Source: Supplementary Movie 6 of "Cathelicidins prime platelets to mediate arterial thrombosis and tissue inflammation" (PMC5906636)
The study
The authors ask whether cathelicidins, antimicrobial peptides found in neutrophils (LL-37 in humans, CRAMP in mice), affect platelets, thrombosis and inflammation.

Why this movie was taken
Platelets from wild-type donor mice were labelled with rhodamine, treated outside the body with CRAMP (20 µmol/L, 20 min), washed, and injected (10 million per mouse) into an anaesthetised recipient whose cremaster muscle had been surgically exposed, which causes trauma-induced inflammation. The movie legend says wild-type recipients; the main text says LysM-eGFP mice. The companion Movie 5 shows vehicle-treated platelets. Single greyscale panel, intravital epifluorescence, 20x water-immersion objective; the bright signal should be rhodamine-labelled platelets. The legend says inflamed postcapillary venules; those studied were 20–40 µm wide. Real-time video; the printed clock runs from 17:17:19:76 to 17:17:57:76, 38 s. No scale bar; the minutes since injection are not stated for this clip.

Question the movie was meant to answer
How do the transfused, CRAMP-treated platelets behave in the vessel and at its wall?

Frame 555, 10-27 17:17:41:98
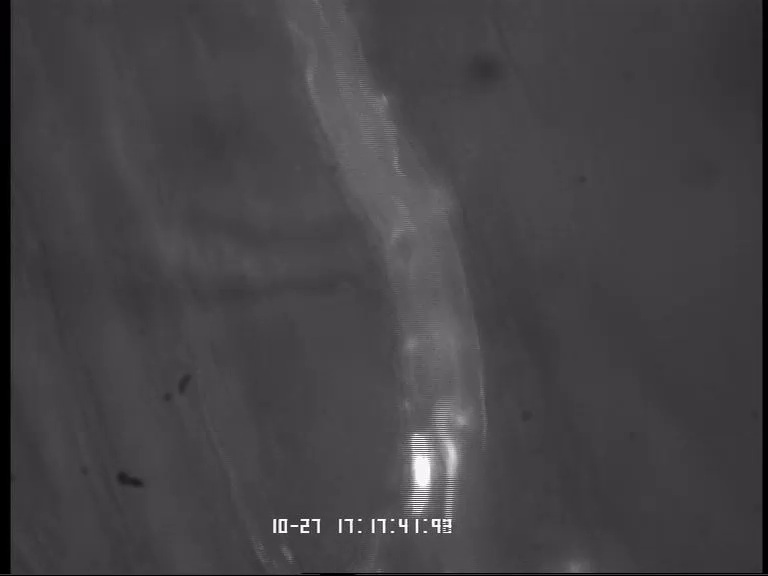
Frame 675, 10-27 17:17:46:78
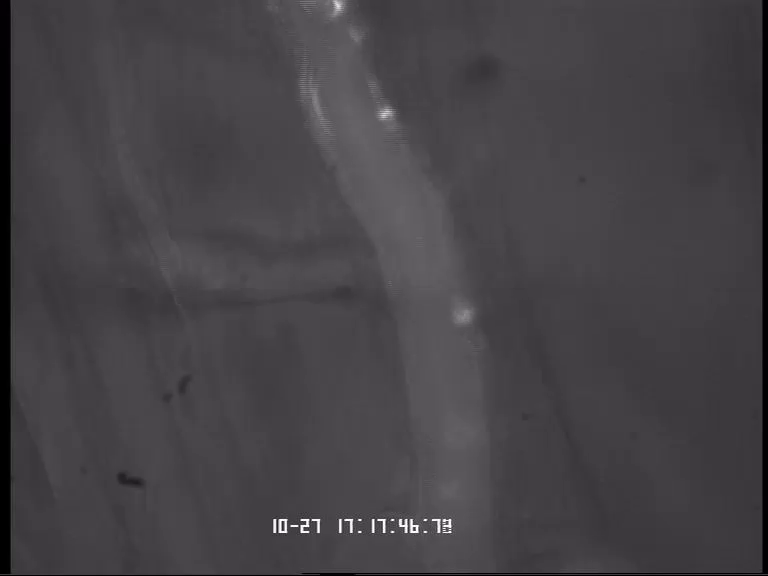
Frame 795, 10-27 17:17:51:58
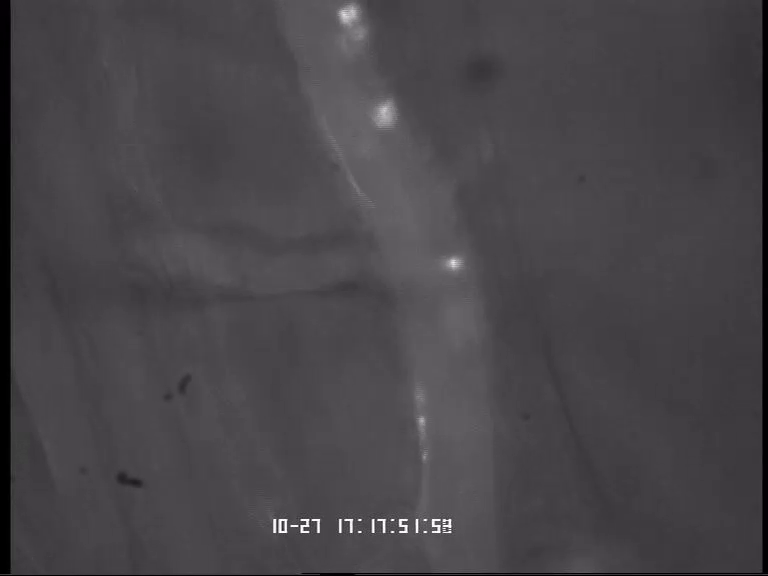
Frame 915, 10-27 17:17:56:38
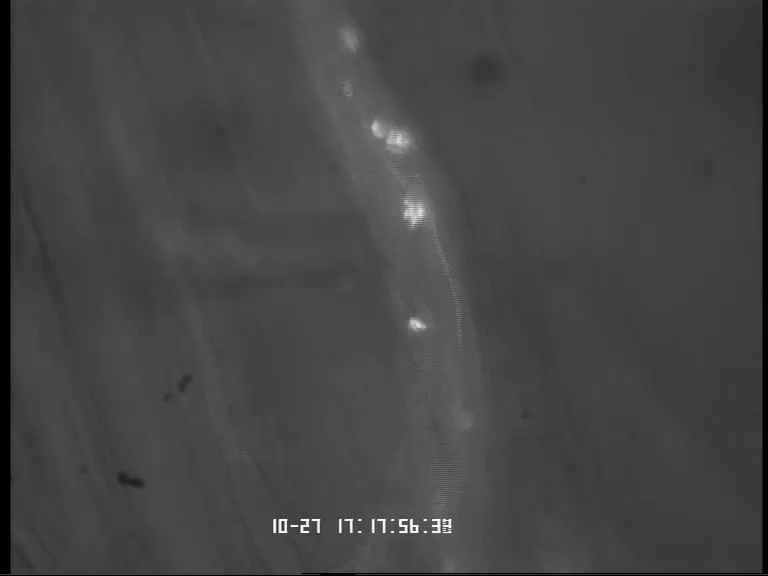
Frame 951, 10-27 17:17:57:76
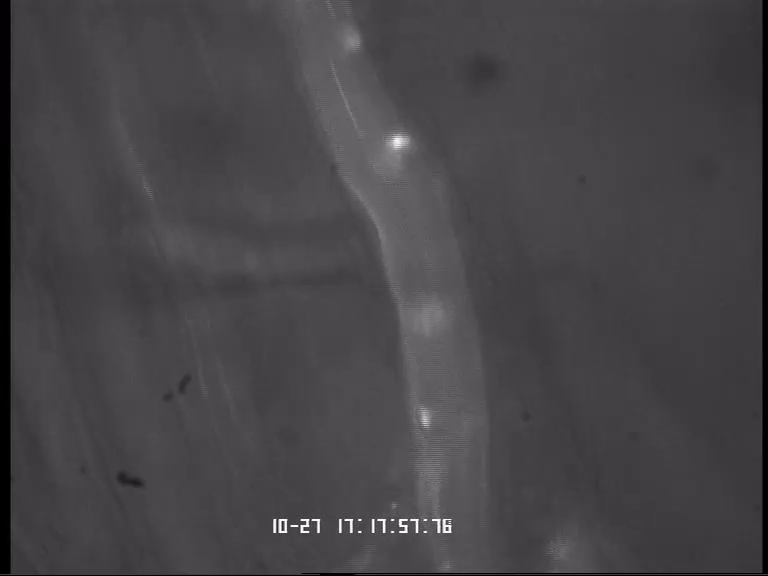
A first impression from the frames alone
String of platelet-sized labelled points creeping along the wall together. Seen: about 51-52 s, several small separate points line up along one wall. The row moves downstream at about 12-23 µm/s (assuming a 20-40 µm venule) while free-flowing platelets streak past. Most other slow bodies are compact and wider than a platelet. Known: platelets can decorate von Willebrand factor strings on activated endothelium, and rolling leukocytes can pull long membrane tethers. Inference: the points may share a sliding string, a tether or a shear-stretched aggregate. They could also be independent platelets rolling in file.

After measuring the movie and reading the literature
Row of platelet-sized points slides along vessel wall
Once in a 38-second clip, about five platelet-sized bright points moved slowly in single file along one wall of an inflamed mouse vessel; one gap between points looked much the same a second later while the gap to the leading point widened, so whether they were joined cannot be told.

Platelets meet an inflamed venule wall singly, in clumps and on leukocytes. This finding asks whether a row of labelled points was one linked object. The tests that would decide it, VWF and leukocyte labels, GPIb block, and every video frame, could not be run, and one test available came out partly against: the leading point separates from the rest.

What is seen is one event in one 38 s clip. At frame 787 five small points stand in line on the left wall with gaps of about 10, 19, 12 and 20 px, in both video fields. If the vessel, 72-76 px wide, is 20-40 um across, the row is 16-34 um long. After tissue motion is removed, the second and brightest points move at 64 and 65 px/s, about 18-36 um/s, while other signal streaks past.

Evidence for a link is one gap. Between the second and brightest points it is 19 px, 22-24 in blurred frames, then 19-21 px after about 70 px of travel. Four other bodies on these walls moved at 46-84 px/s; with that spread two independent bodies would keep a gap so well about 6% of the time, or 20% if speeds differ less.

Evidence against is as plain. The gap to the leading point opens from about 30 to 42 px. A lone point on the same wall moved at about 62 px/s, so shared speed proves nothing. The whole-pattern match at 811 does not beat its null. At 799-805 the second point is not resolved, and at 809 the two fields disagree. I give a link among the central points about 50% and independent rolling about 40%.

The kind of link is untested. A ring-shaped, leukocyte-sized body with a bright trail was at this wall half a second earlier; that it left the row is inference. An anchored VWF string fits poorly because all points travel.

Nothing ties the row to CRAMP: by eye the vehicle movie has a shorter, slow row, which the automatic count missed. In Movie 6, 14 other flagged runs were not rows by eye.

The paper's text, Fig. 6 and the readable supplements do not mention it; Supplementary Figs 1-4 were not viewed. The nearest known result opened is rhodamine-labelled platelets on VWF strings in mouse venules (PMC4876317); beaded neutrophil tethers of up to 30 um are next (PMC4928115). What is left as new is small: a row that slid along the wall and partly came apart, seen once.

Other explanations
(1) Independent platelets rolling in file, about 40%. For: leading bead separates; a lone point on the same wall at 831-843 moved about 62 px/s, the row's speed; the pattern match of 811 to 787 (r = 0.82) is below the 95th percentile of the null (0.86), and 793-805 match poorly (0.63-0.75). Against: kept gap, about 6% under the measured speed spread. 
(2) The late row (807-815) is a different group from the early one (783-797), about 8%, which would remove the evidence for a link. For: no second bead resolved at 799-805. Against: the brightest bead advances steadily through the gap, 414 to 431, 438, 450, 453 px. 
(3) Image artefact, about 2%. Fields agree and tissue motion was removed. 
Within the 50% for a link, by kind (inference only): stretched aggregate about 22%, leukocyte tether or fragment carrying label about 18%, released VWF string with platelets about 10%. Against an anchored VWF string: every point moves. Against a tether: label was put on platelets, and no leukocyte is clearly attached at 785-815, though a blurred glow lies about 45 px to the side at 787-791.

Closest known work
Nearest: PMC4876317 (opened, passages): platelet-decorated VWF strings in mouse mesenteric venules, platelets labelled with rhodamine 6G, x20 intravital. Same: dye, vessel type, platelets in a row. Differs: FeCl3 injury, strings secreted by endothelium; the passages read do not describe a sliding row. PMC4928115 (opened, passages): rolling neutrophils in vitro, tethers 1.2-30.1 um, some with grape-like structures, 28 of 193 breaking tethers became slings. Same: length range, beaded look. Differs: attached to a cell, membrane dye. PMC8230032 (opened, passages): review; tethers seen in vivo, broken pieces left behind. Left as new: only that a row translated along the wall while one gap held and another opened, seen once. Other search hits were read as title and opening only.

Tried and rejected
Template match to 787: positive at 785 and 789 (0.96, 0.97) and 807 (0.92), but 811 (0.82), 813 (0.77) below the null 95th percentile; not used as proof. First automatic row count (four or more points, both fields) ran out of time before Movie 5, found 8 runs on the left wall, missed 785-791 and caught only 807-813; of 8 of its flagged frames viewed, none showed a row like this one. Second count finds the row at 783-791, 795-799 and 807-815 but also 14 other runs, and misses the Movie 5 row, so it is neither specific nor complete. Speed null lost several seeds and rests on 4 tracks in Movie 6. First registration gave no output. A fixed anchor at y about 345 on this wall: spots are there at 529-569 and 725-745, no continuity with the row. Two points on the right wall at 429-439 are not a row.

